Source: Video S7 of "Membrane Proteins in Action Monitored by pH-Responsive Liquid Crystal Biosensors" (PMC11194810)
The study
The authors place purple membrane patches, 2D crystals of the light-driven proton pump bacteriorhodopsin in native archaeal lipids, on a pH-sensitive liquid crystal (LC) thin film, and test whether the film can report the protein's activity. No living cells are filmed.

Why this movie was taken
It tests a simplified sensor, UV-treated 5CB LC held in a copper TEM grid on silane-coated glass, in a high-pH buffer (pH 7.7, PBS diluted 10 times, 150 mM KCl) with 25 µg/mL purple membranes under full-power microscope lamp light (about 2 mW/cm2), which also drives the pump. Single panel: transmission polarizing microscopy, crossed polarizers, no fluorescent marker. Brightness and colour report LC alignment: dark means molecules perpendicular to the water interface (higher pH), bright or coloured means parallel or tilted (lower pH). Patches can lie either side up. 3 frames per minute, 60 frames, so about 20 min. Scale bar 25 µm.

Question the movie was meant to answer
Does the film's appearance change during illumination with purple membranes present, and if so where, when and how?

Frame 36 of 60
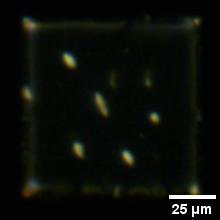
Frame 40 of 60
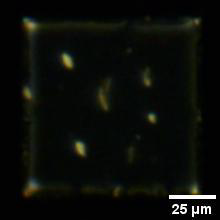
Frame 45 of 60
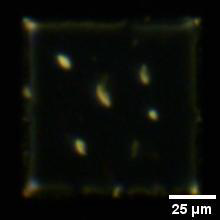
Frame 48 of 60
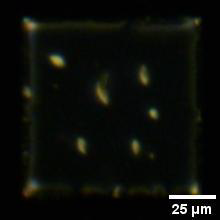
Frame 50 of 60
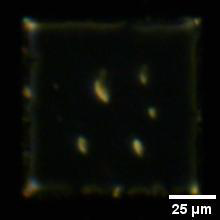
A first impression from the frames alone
One domain dims through vertical and recovers on the opposite lean, then swings back. Seen: the domain is bright leaning one way (39), a faint near-vertical streak (40), bright leaning the other way (41-43), faint again (45), and by 48 bright near its original lean, with only a few micrometres of displacement. Known: between crossed polarizers, tilted LC goes dark when its tilt lies along a polarizer axis. Inference: the 5CB stays tilted and rotates in plane, so a dark site can be a responding site. Brightness alone would then misreport proton release.

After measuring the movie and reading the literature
A sensor spot dims by turning, not resetting
One glowing spot in a liquid-crystal acid sensor fades about fourfold as it swings through vertical, brightens leaning the other way, then swings back, probably because of how it lies between the polarizers rather than because the acid signal went away.

The film is dark where the liquid crystal stands upright and lights up where, by the authors' reading, purple membranes lower the local pH. Has a spot that goes dark stopped responding?

The deciding tests, turning both polarizers or using circular ones, cannot be run on this file, and the only other dark-field movie, S3, was negative (rho 0.09, p 0.09). What follows concerns one event in one of seven tracked domains.

Seen: the lower domain leans left and bright at frame 39 (-21°, peak 122), is faint and near vertical at 40 (+6°, 28), leans right at 41-43 (about +28°, 79-72), fades again at 45 (+8°, 26), and is bright on the left lean at 49 (-27°, 134), one frame later than stated. Grid and background are steady. It shifts about 5.6 µm from 39 to 48, with one 2.4 µm jump at 44-45.

Best account, about 80%: the molecules stay tilted while their in-plane direction passes near a polarizer axis. The predicted sin² relation fits with R² 0.90, and no shifted or reversed order matches it. With the offset taken only from the other six domains it still holds (r 0.85). It passes this held-out test in 4 of 7 domains, misses in 3, and fails to reach significance in the window at zero offset (rho 0.36). Of 30 dim frames, 24 are near vertical, but so are 60 of 212 bright ones. Frame 44 is dim while leaning.

Losing tilt should make the light bluer. The faint target is redder (red/blue 1.84-2.65) than itself at frame 39 (1.65) and than equally faint spots of the same period (1.29). Against this, frame-by-frame colour and brightness are unrelated in the target (p 0.23), and young dim spots are not uniformly bluer. One merged domain shows a dim near-vertical tail beside a bright leaning half.

Untested: what turns the domain. Small spots vanish beside it at 44-45 and 48-49, which hints at patch capture; two coincidences prove nothing. Whether the membrane turns is invisible here.

The paper reports patches moving and merging, not turning or lean-dependent brightness. Figure 6b shows dim vertical and bright leaning spots without comment; Figure 4 shows S3's crowded end state. The optics is textbook: a sensor review prints the formula. What remains new is one time-resolved swing and the caution that this spot's brightness is not a plain proton reading. It does not overturn the paper's qualitative claim.

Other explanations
1. Tilt truly lost and regained (local pH up, then down): about 10%. For: fivefold loss of summed light; frame 44 dim at +24°; weaker opposite-lean state. Against: both minima lie near the offset measured in other domains; colour is redder, not bluer.
2. Both tilt and azimuth vary: likely as a contribution (frame 49 is brighter than 39, perhaps after a merger); counted within the 80%.
3. Replacement by another patch: about 5%. One object in each frame, mostly short steps; the 44-45 jump is the weak link.
4. Curved director field, so the lean is itself partly optical: likely contributes, still azimuthal extinction, and means the measured angle is not the director angle.
5. Camera, focus, drift, compression: under 3%; at frame 40 three neighbours stay at peaks 132, 100 and 118. Track 18, the merging central domain, is also low then (58), at +3°.

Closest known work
Nearest opened: PMC8877457, review of LC sensors. Same: gives I = I0·sin²(2φ)·sin²(δ/2), i.e. azimuthal extinction. Differs: passages read treat dark as homeotropic and bright as planar, with no moving or turning domain. Left as new: a single time-resolved swing through extinction and back in a pump-membrane sensor.
PMC11194810 (source, opened): same movie; moving and merging only.
PMC6331558 (abstract only): asymmetric colloids orient elastically in a nematic; no pH sensor.
PMC8408232 (abstract only): azimuth-dependent phase difference by oblique light; a method.
Nine searches found no such report; non-open literature was not reachable.

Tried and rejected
Fixed-box tracking lost the domain after frame 42; replaced by linking. Zero-offset sin²(2·angle) is weak in the window (rho 0.36, p 0.20) and absent overall in track 2 (rho 0.07). Young domains as a colour baseline are inconsistent, so contemporaneous faint spots were used. Drift, duplicates and lamp dip rejected. Film-wide swing rejected. S3 cross-section negative. Figure 6b could not be measured, only viewed.

